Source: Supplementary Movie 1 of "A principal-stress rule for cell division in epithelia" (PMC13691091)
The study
The authors film epithelial monolayers growing on soft substrates, measure cell shape, traction forces and inferred stress, and ask what sets the orientation and timing of cell division.

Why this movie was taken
It is part of the basic description of the monolayer over about a day of culture. Wild-type MDCK (dog kidney epithelial) cells, untreated, are filmed from confluence in phase contrast. There is no fluorescent marker. Blue lines are the nematic director field, the local orientation computed from image intensity gradients; each line stands for roughly one cell, and its length is weighted by shape anisotropy. One frame every 5 min; the left clock (h:min) runs from 00:00 to 23:15. Scale bar 80 µm. Two panels are side by side; the right one reads 00:10 in both the first and the last frame, so it may be a fixed reference view or a playback artefact. The paper does not explain this layout.

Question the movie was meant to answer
How do cell shape and the local orientation of cells behave over time in a growing confluent monolayer?

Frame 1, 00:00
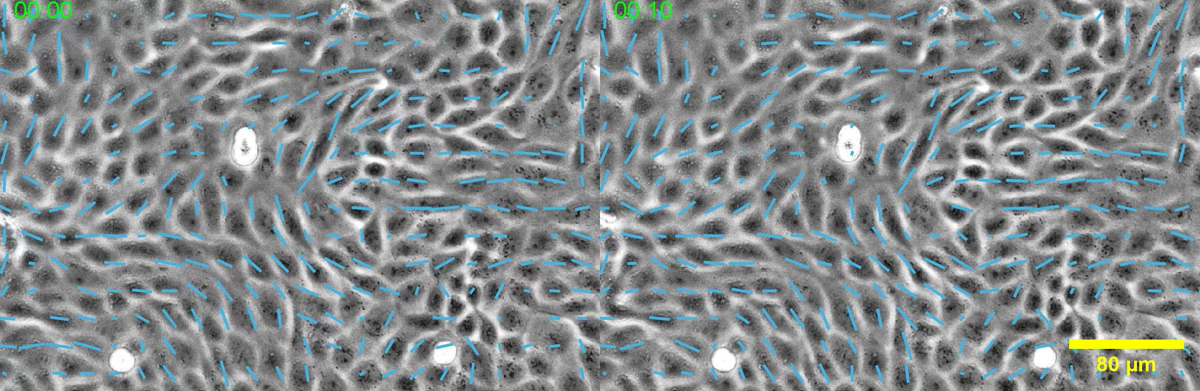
This is a sheet of MDCK kidney epithelial cells, held to its neighbours by E-cadherin junctions and to the soft substrate by integrin adhesions. Actomyosin in each cell pulls on both, so a cell's shape reflects its own contractility and the stress from its neighbours. In such monolayers, elongated cells tend to align locally, and a cell entering mitosis rounds up, then often divides along its former long axis. The movie follows shape and alignment as the untreated sheet keeps growing, the baseline for asking what orients and times division.

The sheet is already confluent, with no open gaps, but it is not uniform. Some neighbourhoods hold spindle-shaped cells lying parallel, with long directors, while others hold compact, nearly isotropic cells with short ones. Alignment is therefore local: below the central bright cell, the cells' axes turn from upright to nearly horizontal within a few cell widths, as around an orientational defect, although one frame cannot establish that.

The central cell has rounded up and has a two-lobed outline, so it is probably in late mitosis, splitting along its long axis. Its thickness makes it bright in phase. Two other round cells could be mitotic, or dying and extruding; their fate will decide.

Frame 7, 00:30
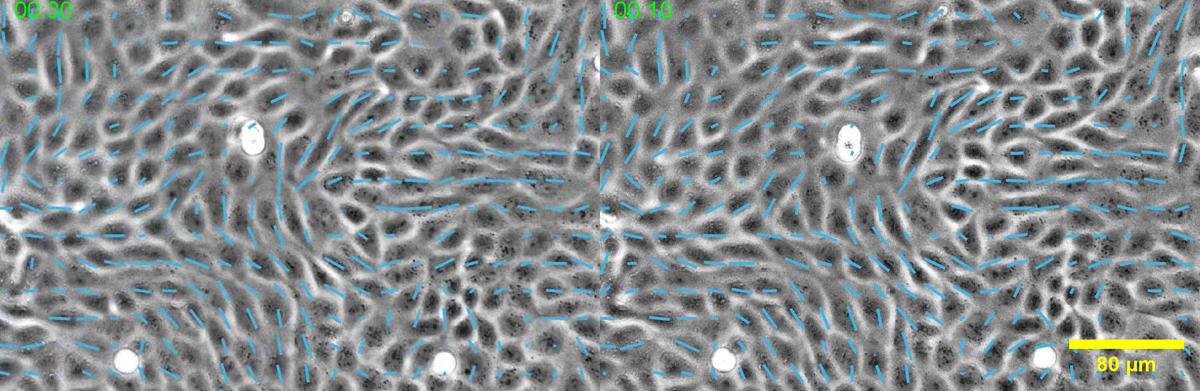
The sheet holds its pattern of alignment over this half hour while its cells shift by only a few micrometres. The parallel spindle cells keep their axis, and the sharp turn below the central cell persists, so it belongs to the tissue rather than to one noisy director map. Neighbour contacts and substrate adhesion probably let shapes relax only slowly. Some directors beside that cell lengthen late, but the cells there hardly change shape, so I would not read this as stretching.

The central cell weakens my earlier late-mitosis reading. Cytokinesis in MDCK cells usually takes minutes to tens of minutes, yet this cell's waist does not deepen and no two daughters separate. Instead it becomes somewhat shorter, and from about 00:20 a dark-centred body with its own bright rim gathers against its upper end. That is more likely a neighbouring cell drawing in beside it than a bleb of the cell itself, though blebbing remains possible. The other two cells stay round, which 30 minutes of mitosis could also explain.

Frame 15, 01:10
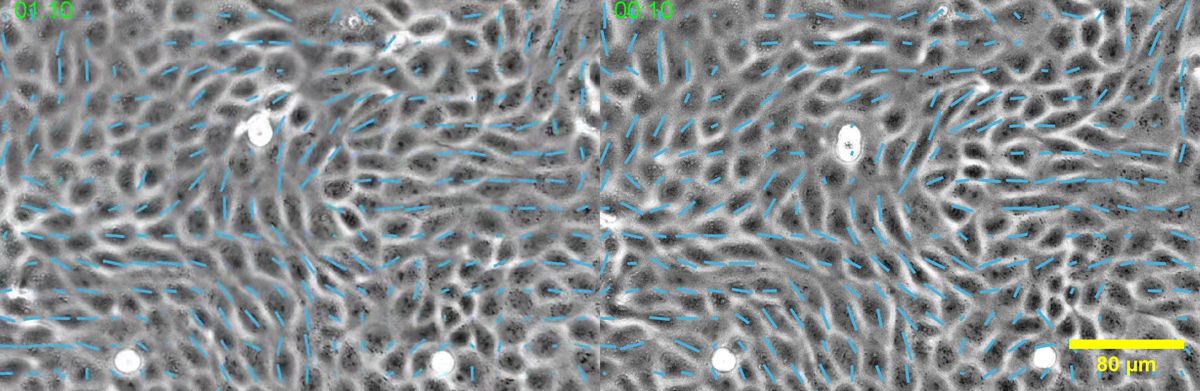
The sheet shows its first clear mitosis near the top. A flat cell there draws in, is oval with a bright rim by 00:40, gains a beaded bright edge by 00:50 and is a bright, ragged body from 01:00, as expected when mitotic cortical contraction rounds a cell and cytokinesis follows. Its daughters are not yet separate at 01:10.

The central cell moves further from division and looks more like a dead or extruded cell, becoming rounder without separating into daughters. The body at its upper end turns into ragged bright arms running along neighbouring cells, with a narrow dark cell beside one arm. Neighbours rounding or dividing next to it explain this better than blebs of the central cell, though blebbing is not excluded. The two other round cells stay undivided after 70 minutes, which makes ordinary mitosis less likely.

Around the sharp turn, cells still arc around the ends of the horizontal spindles, consistent with a comet-like +1/2 defect. In other epithelial monolayers, extrusions cluster near such defects, whose heads are compressed [PMC10112887]. The central cell lies some 60 µm from this one and was already round at the start, so proximity does not show cause.

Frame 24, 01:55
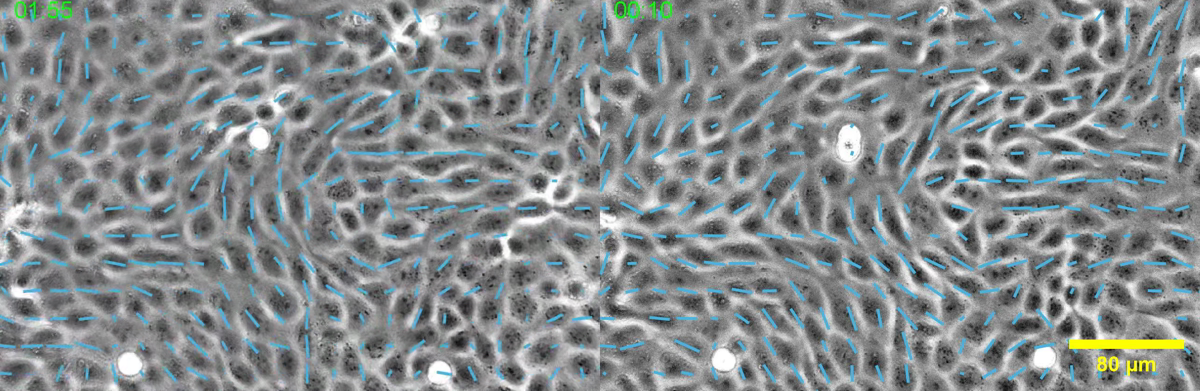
The sheet is proliferating while it keeps its alignment. Among the parallel spindle cells, one flattened cell draws in from about 01:20, as expected when mitotic cortical tension rises and adhesions weaken. It is round by 01:40, bright and thick at 01:50, and at 01:55 two small dark cells flank a bright border, probably newly separated daughters. They lie roughly along the spindles' axis, consistent with long-axis division, though one event proves no rule. Below it, two compact bodies sharpen on either side of a bright boundary and stay paired along the local axis. This is probably another division, although no rounded mother was seen. The mitotic cell near the top also finishes, leaving small dark cells around a bright junction by 01:50.

Beside the central round cell, the ragged arms gather into a small round body, then small dark cells with bright borders, which supports dividing neighbours rather than blebbing. The round cell itself shrinks slightly, and the two lower ones also remain undivided after nearly two hours, favouring dead or extruded cells over mitosis.

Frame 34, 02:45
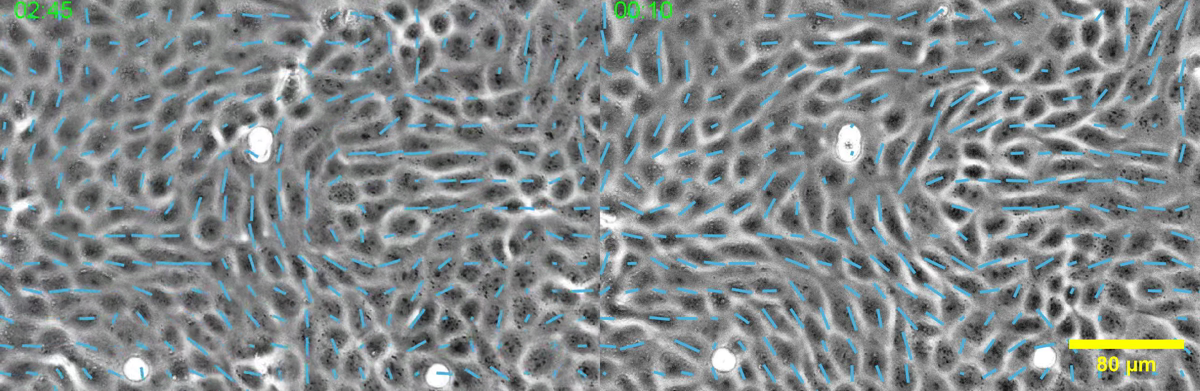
The sheet goes on proliferating. A second spindle cell, lying against the earlier daughters among the parallel cells, draws in at about 02:10, is bright by 02:15 to 02:25, and by 02:35 has become two small round bodies side by side. They separate almost exactly along the spindles' axis, a second division here that follows local alignment.

Just up and right of the central round cell, another flattened cell draws in from about 02:20, is round with a bright rim by 02:30, and by 02:45 has stretched into a narrow body with two dark parts. Rounding then lengthening within 25 minutes fits mitotic cortical tension followed by anaphase and cytokinesis, though separate daughters are not yet clear. Its new axis is steeper than the diagonal directors around it, so not every division matches local alignment.

The cells around the bright junction near the top remain a cluster of compact, dark cells. At the bottom, a narrow cell contracts from 02:05 and turns irregular and bright by 02:40, possibly another mitosis.

The central cell lengthens again and regains two lobes, yet neither flattens into the sheet, so death or extrusion remains likeliest. The upright-to-horizontal turn persists.

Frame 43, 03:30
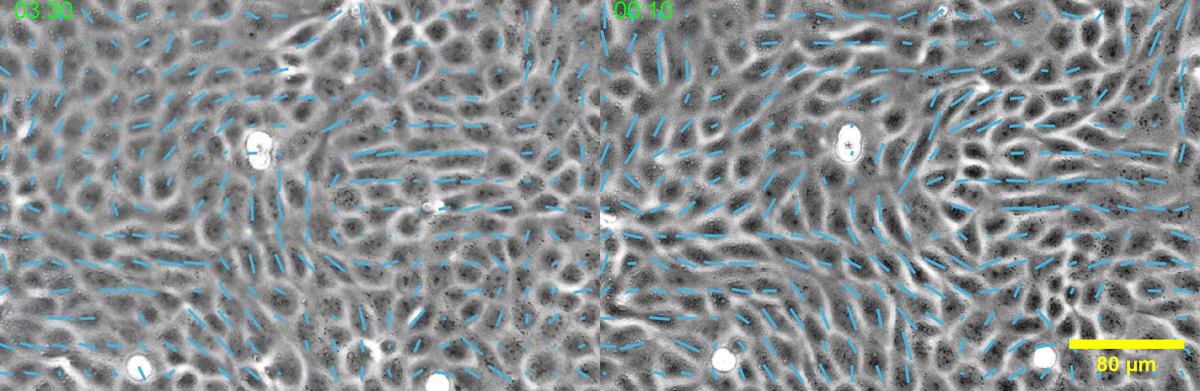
The sheet completes the division that was in progress beside the central cell. The narrow mitotic body puts out small, bright, rounded swellings around 03:00, and by 03:20 two dark cells lie one above the other with a bright border between them. The swellings are probably transient blebs relieving cortical pressure. At 03:30 both daughters are still compact and dark with a thick border between them, so they have not yet re-spread. They separated along a steep axis although the surrounding directors are diagonal to nearly horizontal, so this division did not follow local alignment. Each daughter is a lens lying across the division axis; that is the shape a cell cut in half would leave, so it need not mean realignment with neighbours.

Near the bottom, another cell rounds from about 02:50, turns ragged by 03:15 and has a small dark cell beside it by 03:30, probably a daughter. A small bright body also appears among the spindle cells from 03:25; division and death both remain possible.

The central cell's waist is clearer, but neither lobe spreads, so death or extrusion still fits best. The upright-to-horizontal turn persists.

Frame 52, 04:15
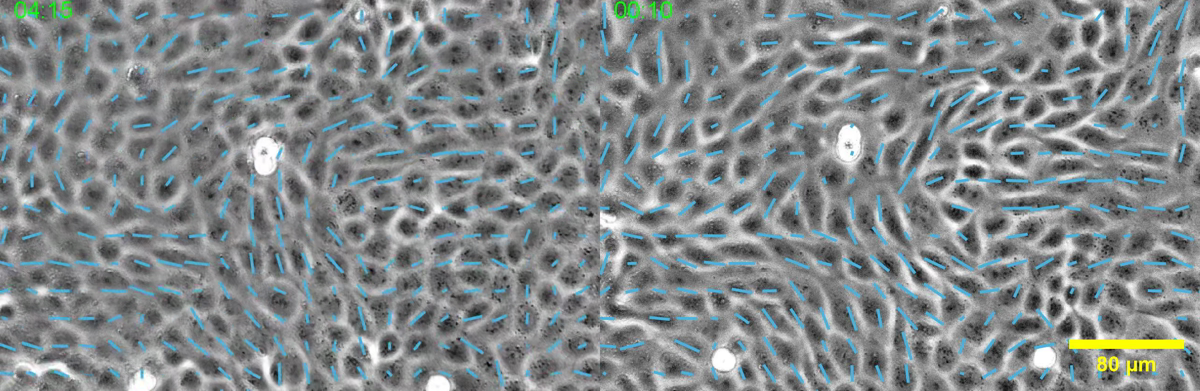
The sheet keeps proliferating, and compact cells accumulate within and beside the aligned ones. The small bright body among the spindle cells gives way by 03:45 to two compact dark cells on either side of a bright junction, lying along the spindles' axis, so it was a division aligned with its neighbours. Near the bottom, the ragged cell likewise leaves small dark cells, probably new daughters. New daughters could shorten the local directors until they spread and elongate again. The pair beside the central body keeps its dark, compact form until about 04:00, then its shared border begins to fade, as slow re-adhesion and flattening would.

In the nearly isotropic region up and left of the central cell, a flat cell becomes granular around 04:00 and gains a speckled, bright rim by 04:10. This could be mitotic entry or early apoptotic blebbing. Another small bright body appears near the upper right.

The central cell stays two-lobed and undivided; bright fringes around it at 03:40 mostly retract, so they may be neighbours ruffling. The lower-left round cell shifts abruptly between 04:00 and 04:10 and looks ragged, consistent with a loosely attached, extruded cell. The upright-to-horizontal turn persists.

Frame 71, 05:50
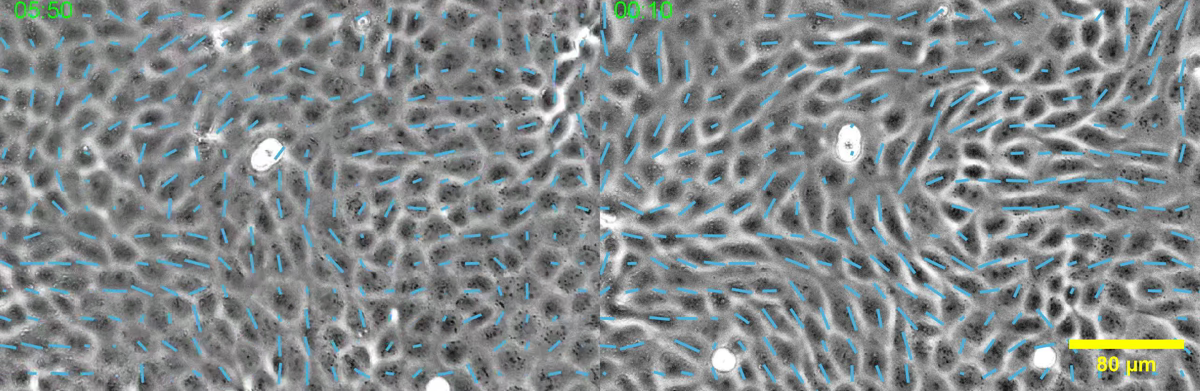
The sheet goes on losing its spindle shapes and becomes more cobblestone-like. Clearly elongated cells, about one in six at the start, are now about one in fifteen. The horizontal axis survives among the once-parallel cells, but fewer directors stay long, and the upright-to-horizontal turn is fainter. Crowding through division, plus relaxation of contractile tension, could drive this; other MDCK monolayers also become columnar and isotropic as they mature [PMC11698036].

Near the upper right, a cell rounds by 04:35, turns bright at 04:55 and by 05:15 is two dark daughters across a bright border, separated steeply. That border joins others into a bright zigzag by 05:50 as neighbouring cells turn dark and compact, probably with more divisions.

The granular cell up and left keeps its speckled rim until 04:40, then becomes a bright patch with a compact dark cell beside it by 05:00, so mitosis fits better than apoptosis. Nearer the central body, another cell rounds and beads from 05:15 and is bright by 05:50; its fate is open.

The lower-left round cell slides out at the lower edge of the field by 05:00. The central one tilts without dividing; both fit loosely attached, extruded cells.

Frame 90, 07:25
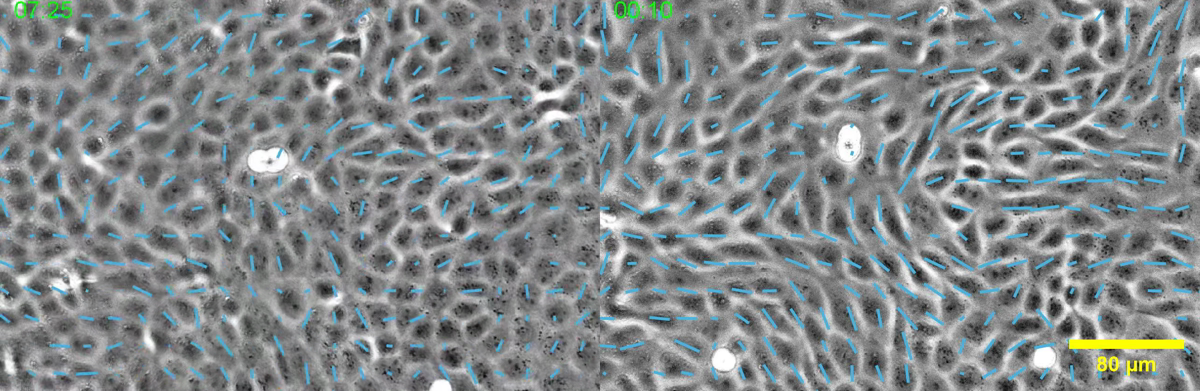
The sheet probably begins to lose a cell near the top. Between 07:15 and 07:20 a flat cell there turns abruptly into a dark, sharp-cornered shape inside a bright outline, and it stays so at 07:25. Sudden shrinkage and thickening of one cell fits apoptotic collapse, which in other MDCK sheets marks the start of extrusion [PMC7810754]; a brief local tear is less likely.

Divisions continue around it. The beaded cell left of the central body becomes two dark cells, one above the other, by 06:15. Below the central body, a cell is round with a bright rim at 06:20, splits at 06:35 and leaves small dark, bright-bordered cells by 06:55. At the left, above the horizontal band, a bright speckled spot forms between dark bodies by 06:40 and fades by 07:10, probably a division with brief blebbing. Within the band, another cell is beaded from 06:55 and a bright, ragged mass by 07:25. Since beading preceded division nearby, mitosis is the likelier reading, with death possible.

The band keeps its horizontal axis, so neighbours seem to absorb local turnover. The central body turns to lie horizontally, still two-lobed, as a loosely attached extruded cell might.

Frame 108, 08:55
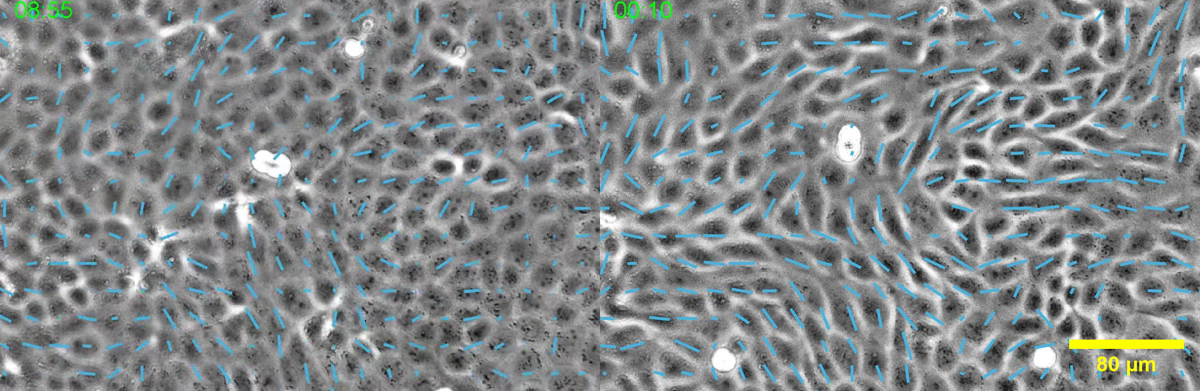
The sheet completes its clearest cell loss so far. The collapsed, dark cell near the top shrinks further by 07:35, and between 07:40 and 07:45 it becomes a bright, lobed body that changes shape for over an hour without dividing. Neighbours fill its place without a visible gap, as expected when they close beneath an apoptotic cell by crawling and actomyosin contraction.

Division continues. In the left band, the ragged mass gives way to small dark cells with bright borders by 07:55, which persist, so that cell probably divided. A second cell there is beaded from 07:55 to 08:25, then bright and ragged by 08:55; its daughters are not yet resolved. Beading may be surface blebbing or folding as mitotic contractility rises.

Right of the central body, a cell draws in at 07:35, is ragged and bright around 08:00, and from 08:15 is two dark, bright-rimmed cells separated along the nearly horizontal local axis. Just below and left of the central body, another cell is round with a bright collar by 08:25 and a bright cross of borders by 08:55, probably mitotic.

Cells are mostly polygonal, with shorter horizontal directors in the band, so residual alignment stays weak as compact cells accumulate.

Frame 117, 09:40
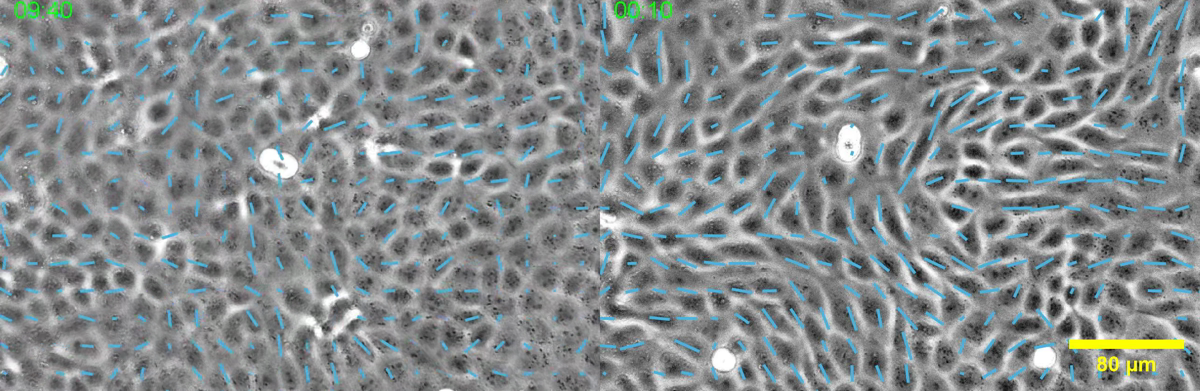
The sheet keeps dividing, with several cells at different stages at once. Just up and right of the central body, a flat cell draws in by 09:10, is round with a bright, beaded rim from 09:20 to 09:30, and gives way to a diagonal bright streak by 09:40. That pace fits mitotic rounding followed by division, the streak perhaps being a thick new border, though I cannot assign both daughters. A granular neighbour to its right brightens similarly. Lower down, a cell ringed with beads breaks up into short bright bars by 09:40, so its fate is still open.

The second beaded cell in the left band is now two dark daughters on either side of a bright border, clear by 09:15 and lying along the band's axis. The cell just below and left of the central body also finishes: by 09:25 two dark cells lie side by side across an upright border, although the directors there run steeply, so this division crossed local alignment. The pair to the right stays dark while its shared border narrows, an early step in re-adhesion.

The central and top bodies remain undivided. Directors stay mostly short, so this turnover is not restoring long-range alignment.

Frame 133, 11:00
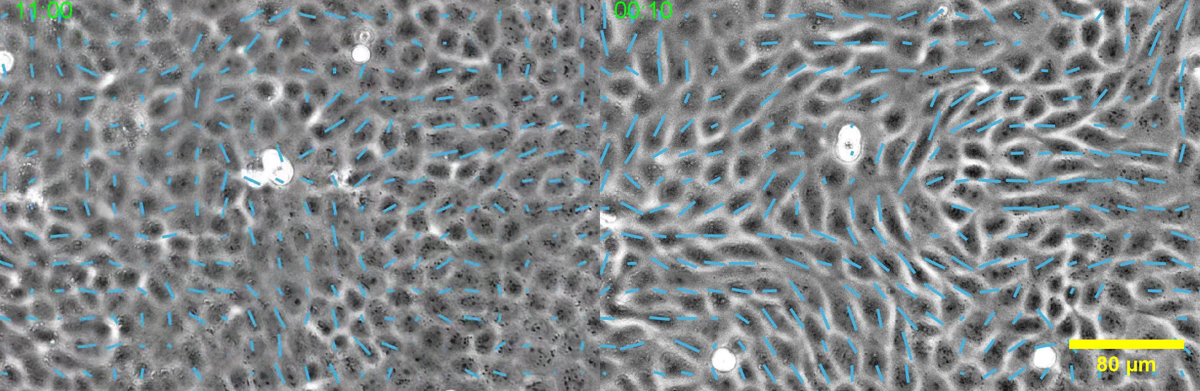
The sheet completes two of the divisions left open and starts others, so turnover stays scattered. The granular neighbour right of the central body gives way by 09:55 to two dark cells amid bright patches. By 10:20 they lie diagonally with a bright border between them, and they lose contrast by 11:00, as daughters re-adhering and spreading would. Their separation axis is broadly compatible with the diagonal-to-horizontal directors nearby, but those are short and variable. The beaded cell lower down resolves into small dark cells by 10:05, so division now fits better than death.

Below and right of the central body, a flat cell draws in from about 10:20, has a rounded outline by 10:45 and is ragged and bright by 11:00, probably mitotic. A cell touching the body's lower left brightens similarly; mitosis or death is possible. A heavily speckled patch farther left, visible since about 10:05, has no daughters.

The central body tilts but does not divide, so it is probably pushed passively by its neighbours. Cells stay polygonal and alignment stays short-ranged.

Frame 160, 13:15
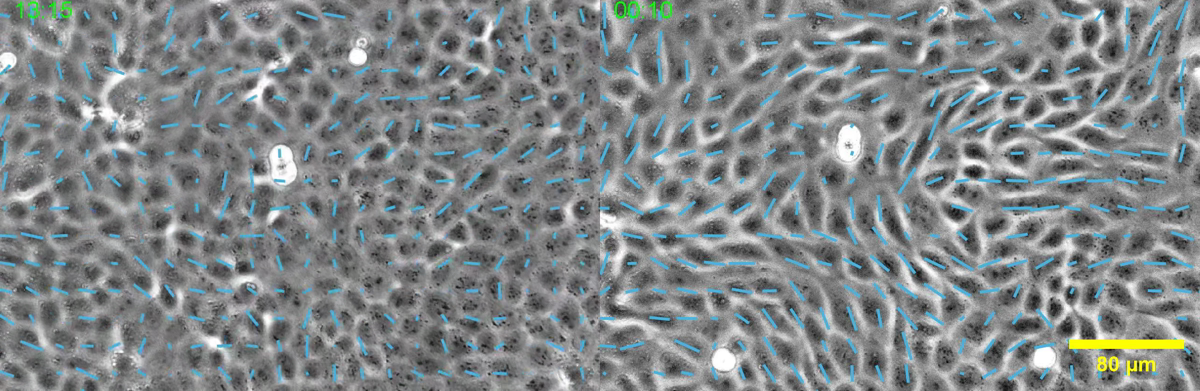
The sheet keeps dividing in scattered places, but the speckled patch left of the central body follows a slower course. Its ring sharpens around a granular core by 11:45, and at 13:15 that core is still whole under a thick bright arc. More than three hours of speckling without daughters is long for the mitoses seen here, so a dying cell with neighbours tightening around it is likely; an abnormal mitosis could also linger. The bright, ragged mass at its left edge is a separate neighbour, which is round at 12:25, beaded from 12:35 and bright by 13:05, probably dividing.

The flat cell that rounded below and right of the central body has divided: from 11:25 two dark cells lie side by side across a bright border. The bright cell at the body's lower left probably divided too, since a compact dark cell emerges there by 11:45 and persists beside a bright border, though its sister is unclear. Above, a round, bright-rimmed cell gives way at 12:55 to dark cells bordered by a diagonal bright line, also probably division.

The central body turns upright but stays undivided. Directors on the right shorten and vary more, so the remaining horizontal alignment weakens as cells stay polygonal.

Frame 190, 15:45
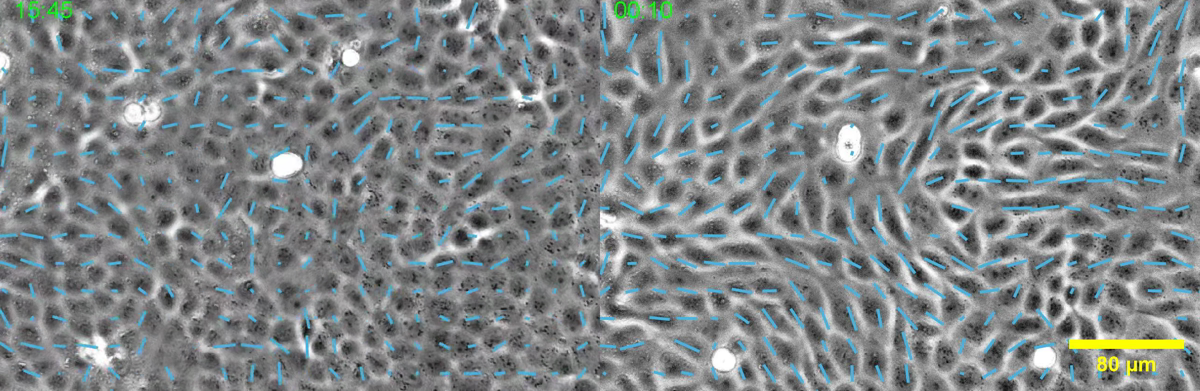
The sheet most likely sheds the slowly changing speckled cell left of the central body. A bright-edged ring still encloses a granular centre until 14:25, drawn into a crescent on one side; by 14:35 two round, refractile bodies stand out there, and they stay side by side without spreading for over an hour. That abrupt rise after hours of speckling supports extrusion: neighbours probably close in beneath the cell by actomyosin contraction and crawling, leaving fragments on top. A failed division could also leave a pair. The central two-lobed body may have a similar origin; it turns from upright to nearly horizontal, still not spreading.

Right of the central body, a cell draws in at 13:15, brightens at both ends by 13:35 and by 13:50 is replaced by dark cells across a bright border, an ordinary division of about half an hour. That border then lengthens diagonally along neighbouring compact cells until 15:20.

At lower left, beside a cell speckled since 13:15, a neighbour draws in at 15:15, is round with a bright rim at 15:30 and a bright, ragged mass by 15:45, probably mitotic.

Elsewhere cells stay polygonal and directors mostly short, so neighbours seem to absorb this loss without regaining long-range alignment.

